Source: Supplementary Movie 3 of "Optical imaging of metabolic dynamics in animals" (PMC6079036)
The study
The authors give cells and animals heavy water (D2O), so that newly made lipids, proteins and DNA carry carbon–deuterium (C–D) bonds, and image these bonds with stimulated Raman scattering (SRS) microscopy.

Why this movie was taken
It is the off-resonance control for Supplementary Movie 1, which records D-labeled lipids at 2135 cm-1. An intact mouse that drank 25% D2O for 9 days was anaesthetised with isoflurane and kept warm, with one ear held gently between a cover slip and a glass slide. The imaged region is the sebaceous glands under the ear skin. The recording is listed as 2135 cm-1 with resonance off, so it samples the non-resonance background; contrast that is not Raman, such as two-photon absorption, does not depend on the resonance state. There is one panel, shown in green; no fluorescent marker is described. The movie has 50 frames of 512 by 512 pixels. Frame interval and pixel size are not stated, and the first and last frames show no clock or scale bar.

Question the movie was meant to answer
What signal, if any, is present in this tissue with the Raman resonance off, and how does it behave from frame to frame?

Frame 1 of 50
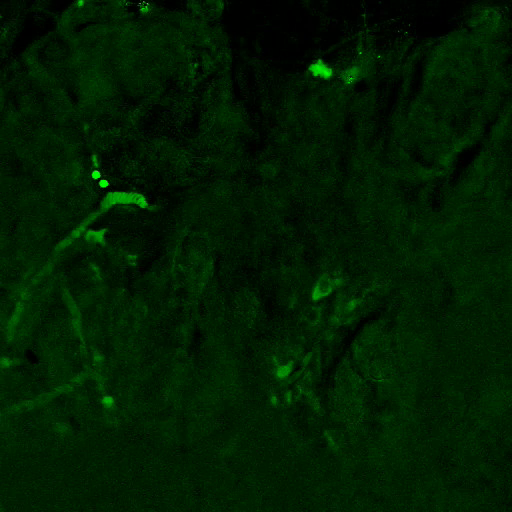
This is living mouse ear skin, where sebaceous glands sit beside hair follicles and are supplied by dermal capillaries. Gland cells normally make lipid, fill with droplets and finally burst to release sebum. After nine days of D2O, newly made lipid should carry C–D bonds. With the resonance off, that lipid should drop out, so this recording asks which signals remain that do not report lipid synthesis.

The glands are nearly silent. In the on-resonance recording of this field, droplet-filled cells shine just above the bent capillary and in the lower gland; here the upper gland's place is slightly darker than background and the lower one barely stands out. The faint rounded lobes elsewhere are not those glands. The strongest organised signal follows narrow, branching capillaries. Their contents are probably red blood cells, whose haemoglobin absorbs strongly and almost independently of wavenumber [PMC8913696]. One bent segment is finely cross-striped, as if red cells were packed like a stack of coins, although cells passing during the raster scan could also produce stripes. Two compact discs lie in line with a faint tube. They were absent early in the on-resonance recording, which apparently came first, and formed there one after the other, so they are more likely altered, lodged red cells than vessels seen end-on. A small dark oval lies near the lower vessels. The irregular bright clumps near the upper edge could be pigment or hair material. One frame cannot show whether blood is flowing; frame-to-frame changes within fixed vessel paths would support it.

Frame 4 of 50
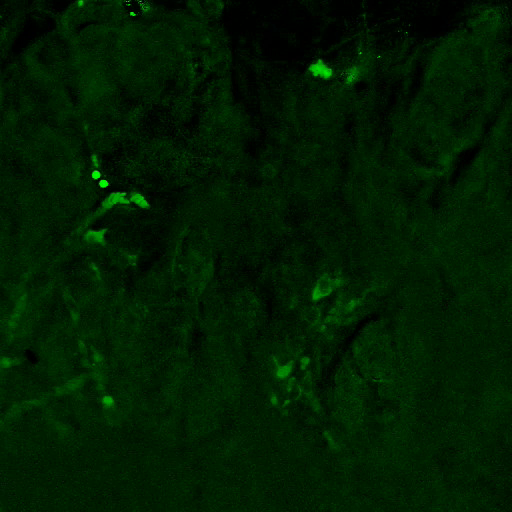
Blood is probably moving through these capillaries as broken trains of red cells separated by plasma. The column that filled the bent vessel and its diagonal limb has thinned: the limb's lower part emptied first, leaving one small bright body, then its far end partly refilled while a gap opened in the bend. The lower branch likewise faded and refilled, and short segments shift along a straight vessel beside the lower gland. The vessel paths stayed put, so their contents changed rather than the tissue shifting. Uneven red-cell supply is normal in capillaries, though gentle compression of the ear could also slow or interrupt it. Flow direction remains uncertain because cells may travel far between frames.

The stripes now look like separate, tilted plates, which fits stacked red cells, but scanning moving cells could still slant or repeat them. The two discs did not move, as expected of lodged bodies and not of freely flowing cells. The nearby angular body is also fixed, and the glands remain dim.

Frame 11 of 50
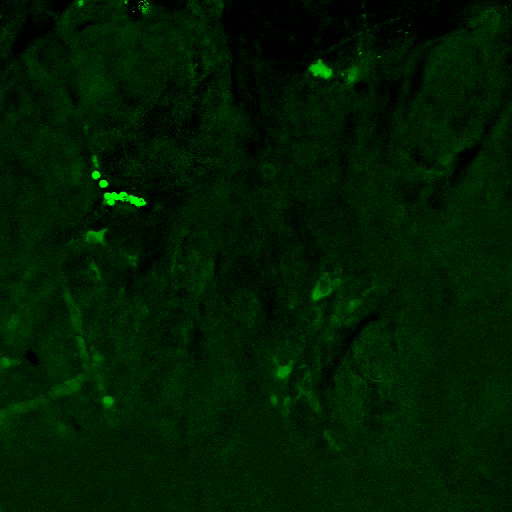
Red-cell flow has probably stalled in the bent capillary, and the trapped cells are changing. The tilted plates first straightened into an upright, evenly packed stack, as expected if slowing reduced scan distortion. Rounded, much brighter bodies then appeared at the end away from the diagonal limb and spread along the bend, which now holds a chain of them. Cells in the limb became separate, held nearly the same places for several frames, then dimmed until the limb looked empty.

The new bodies closely resemble the two fixed discs. Those formed within a faint capillary during the on-resonance recording, the second growing from a smaller body, so the same process probably made both. Repeated laser exposure may be heating the haemoglobin of stationary cells; in burns, heat makes red cells fragment and turn spherical [PMC6110454]. Reorientation or altered haemoglobin could also contribute. The signal is near saturation, so the increase cannot be measured.

The upright capillary emptied to about tissue level at frame 8 and refilled at once, and the lower branch kept varying, making a local blockage likelier than arrest throughout the ear. The glands remain dim.

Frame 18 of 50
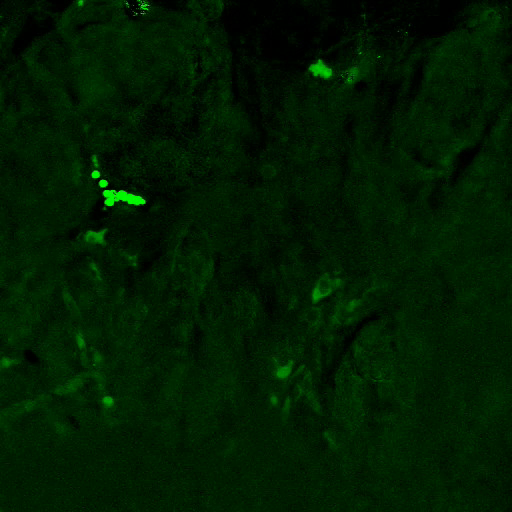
The bent capillary now looks plugged. Its red cells stay packed between the same two ends, and no new train of cells enters the diagonal limb. Near the bend, the limb's course has instead become a streak clearly darker than the surrounding tissue. Loss of red cells is an incomplete explanation, because the upright capillary fell only to about tissue level when it emptied at frame 8. The stalled lumen probably holds something that lowers the signal; in mouse brain, stalled capillaries also look dark in SRS images [PMC8913696]. A second, fainter dark oval is deepening beside the lower branch.

Within the plug, the rounded bodies still shift slightly. The far part of the chain has merged into a nearly continuous mass, while the cells at the limb end have bunched up. This suggests swelling, rounding or crowding of trapped cells, and continued laser heating remains a plausible but unproven cause. Dark specks inside the brightest bodies may be detector overload rather than cell structure.

The lower capillaries carry on: a gap opens at their junction, the upright vessel refills, and then an isolated segment appears in the side branch. Plasma gaps between red-cell trains would explain this, so the arrest still looks local. The glands stay dim, as expected without C–D resonance.

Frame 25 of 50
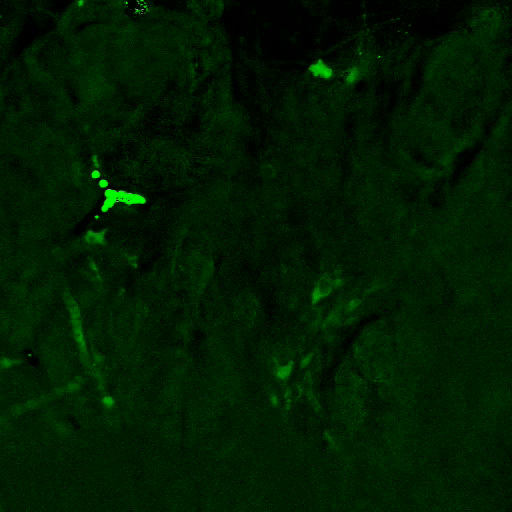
The bright plug is lengthening down the diagonal limb, apparently by local conversion of its contents rather than by arrival of new red cells. A speck just beyond the bend enlarges into a rounded body and joins the plug, then a second speck appears farther along and grows where it sits. In the bend, the trapped cells lose their outlines and become one mass. A whole cell lodging should appear at full size, so growth from a point better fits heat-altered or aggregating haemoglobin, or a cell tilting or moving into focus. Laser damage is a reasonable guess, but no unexposed area is available for comparison.

The limb's dark course is now clearer and longer, and could hold stalled or lysed cells that have lost signal. The separate dark oval near the lower vessels, present since the start, had also slowly widened before a tiny speck arises inside it. The fainter second oval stays dark, with no speck.

The lower vessels keep emptying and refilling, and the upright one ends full and cross-striped, so perfusion continues nearby.

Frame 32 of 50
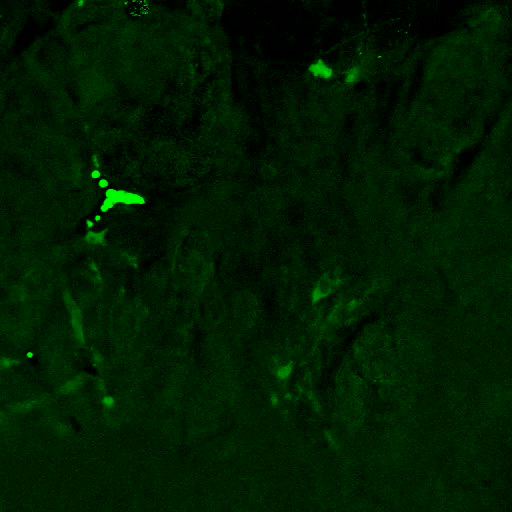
Stalled contents of the diagonal limb keep converting to a bright material at discrete points. The speck beyond the plug grows into a rounded body almost in place, and another speck then arises farther along and enlarges into an angular one, with gaps still between them. In the separate dark oval, the tiny speck likewise becomes a compact body while the surrounding darkness shrinks.

Darkness preceded brightness at both sites, so these places probably hold absorbing material, perhaps lysed or heated red cells whose haemoglobin is aggregating. A heat-induced optical change or contraction into focus could also produce this sequence. The second oval keeps darkening without a bright body, so darkness does not always lead promptly to conversion. The site-by-site spread still suggests laser injury, but does not prove it.

The older plug is now smooth and slightly contracted at its far tip, and the two discs are unchanged. Nearby, the upright capillary loses its stripes, narrows, and partly empties and refills, so blood still moves there. A dark gap opens at its junction at frame 28, clears, and returns larger at frame 32. Smaller, brief dark gaps occurred at the same spot from frame 2 on, so this could be intermittent red-cell-poor plasma or the start of a recurring obstruction. The glands remain dim.

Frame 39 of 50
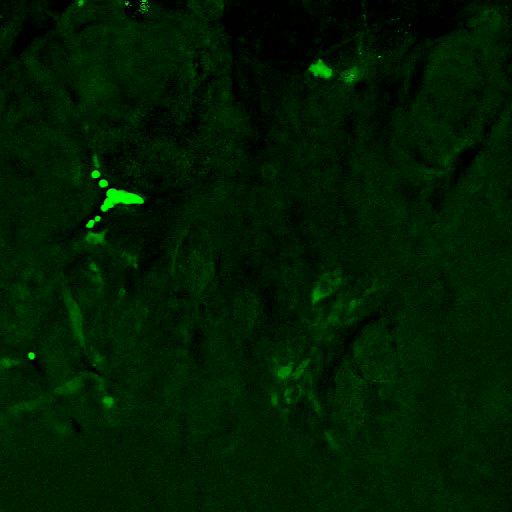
The injury-like conversion in the stalled limb is slowing and staying local. The angular body at its far end lengthens into a two-lobed one within the first few frames, nearly closing the gap to its round neighbour, and then holds its shape. The main plug barely changes. The body in the separate dark oval grows by about half in area, then levels off, jostling back and forth by a fraction of its width. This fits a limited amount of trapped red-cell material being used up, probably by heating, though saturated signal could hide further change.

The upright capillary still carries blood. The dark gap at its junction vanishes for three frames as the column becomes continuous, then opens at frame 36, nearly closes, opens wider at 38 and shrinks again. This argues against a lasting stall there. Repeated passing gaps or a partial, intermittent obstruction remain possible. Darkness can therefore be reversible, and alone does not mark damaged contents.

Beside the lower gland across the field, the straight capillary and small ring-like profiles keep filling and emptying, about as actively as at the start. That makes a second region where perfusion continues. The glands remain dim.

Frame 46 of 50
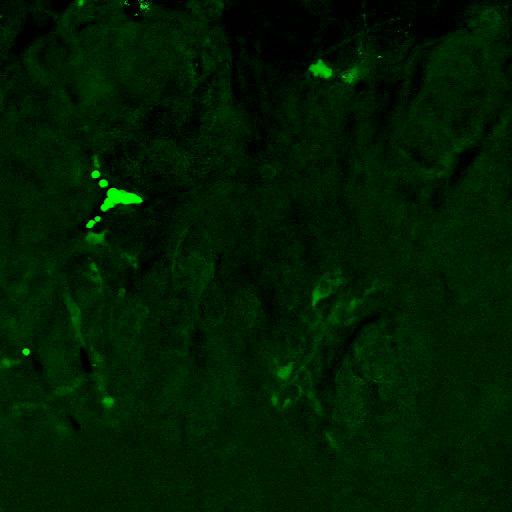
Conversion in the stalled limb has nearly stopped, while blood still moves in the vessels below. The two-lobed body smooths into a short rod, the main plug's far tip retracts slightly, and the discs hold still. Rounding and mild contraction fit aggregated, probably heat-altered red-cell material settling, though saturation hides internal change.

The compact body in the separate dark oval is not anchored. It creeps along the oval's long axis by nearly its own width, fastest at first, leaving a longer dark streak behind, while structures nearby do not move with it. That suggests a loose body nudged through a narrow lumen by residual flow or contraction of its surroundings; slow drift rules out brisk perfusion there.

The lower branch empties to an isolated segment, then partly refills. The dark gap at the upright capillary's junction is open in most of these frames and changes shape, but at frame 42 it fades to tissue level before reopening. One passing plasma gap cannot explain a gap that keeps returning to the same place; recurring red-cell-poor plasma or a partial obstruction that briefly gives way is likelier. The glands remain dim.

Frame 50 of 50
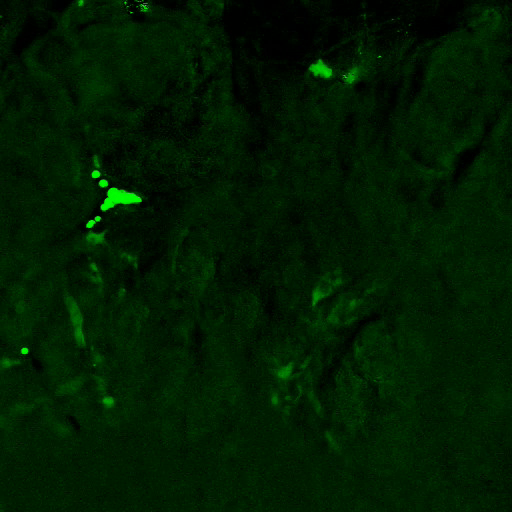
Red cells keep passing through the lower capillaries to the end, beside a blockage that has nearly settled. The dark gap at the upright vessel's junction is still wide at frame 47, then shrinks to a crescent and fades to tissue level, while the column above thins to a thread and returns as a short, blunt-ended train. The lower branch joins the junction, lengthens, then breaks up again. This second return to tissue level, after the one at frame 42, suggests that any obstruction there is intermittent; slow clearing of red-cell-poor plasma fits as well, and the lumen could also have narrowed. The small vessels near the lower gland vary too.

The stalled limb and discs hold their form, and the plug's far tip retracts only slightly. The loose body creeps a little farther from its dark streak.

The glands never brighten, so the off-resonance signal is mostly non-Raman absorption, probably from haemoglobin: changing where blood flows, persistent and near saturation where it stalled. Neither should be read as new lipid at 2135 cm-1. Laser injury remains the likeliest, untested cause of the plug.

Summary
Sebaceous glands make lipid, while nearby capillaries supply them with red cells whose haemoglobin can absorb light without Raman resonance. The glands stayed dim throughout; no frame interval is given, so times are frame numbers. At frame 1, a bent capillary held a cross-striped column, probably stacked red cells, continuing into a diagonal limb. By frame 4 the column had broken and partly refilled, consistent with flow. By frame 11 the bend held a stationary chain of very bright rounded bodies, and the limb had emptied of signal; from about frame 12 the limb turned darker than tissue. The chain fused by frame 25 as bright material extended into it. New bodies grew there at separate points until about frame 37, then nearly stopped changing. From frames 25 to 50 the plug's far tip retracted slightly. The lower capillaries, and a straight vessel beside the lower gland, kept emptying and refilling to the end, so the arrest was local. A dark gap at the lower junction was brief and small early on, but open in most frames after 35. Laser heating of trapped red cells is the likeliest cause of the plug, but untested.

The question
Signal clearly remains with resonance off: frame 1 shows it in vessels and compact bodies while the glands are only faint. It behaves in two ways. In the flowing capillaries it comes and goes along fixed paths, as blood would (frames 25, 39 and 50). In the bent capillary it becomes near-saturated, persists and spreads locally (frames 11 to 39), then nearly settles. The matched on-resonance movie shows the same field with both glands steadily bright, far above background; here the upper gland's place is slightly below background and the lower one only a little above it. Nearly all the gland signal in that movie therefore depends on resonance, while the vessels do not. Two-photon or other pump–probe absorption by haemoglobin is the probable source; in mouse brain the haemoglobin signal is likewise strong and nearly independent of wavenumber [PMC8913696]. One off-resonance setting cannot separate these absorption processes.

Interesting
First, dark sites preceded bright bodies in the limb and in a separate oval (frames 12 to 39), while a second oval only darkened, from about frame 9 to the end. Both ovals were absent for most of the on-resonance movie, and the two discs formed during it, which suggests damage accumulating with exposure if, as it appears, that movie came first. Repeated multiphoton scanning is known to cause cumulative damage in other tissue [PMC4208781]. Lysed or heated red cells may release haemoglobin that aggregates. I am moderately sure of local conversion, but unsure of its chemistry. Varying laser power and dwell time, with transient-absorption spectra and an unexposed control region, would test it.

Second, the fused plug smoothed and shortened by roughly a tenth between frames 25 and 50, while the discs kept their size. Clots elsewhere contract through platelets pulling on fibrin [PMC6297136], but heat-shrunken cells could look the same. I have low confidence in clotting. Labelled platelets and fibrin, with and without an anticoagulant, would distinguish them.

Third, the compact body in the dark oval crept about its own width from frame 39 to 50, away from its dark streak. One disc also drifted after forming in the on-resonance movie, then settled, so lodged bodies can be nudged. Residual flow, tissue contraction or carriage by a migrating cell could move it. The displacement is clear, its cause is not. A plasma dye, a leukocyte label and depth stacks would show whether it lies in a vessel or a cell.

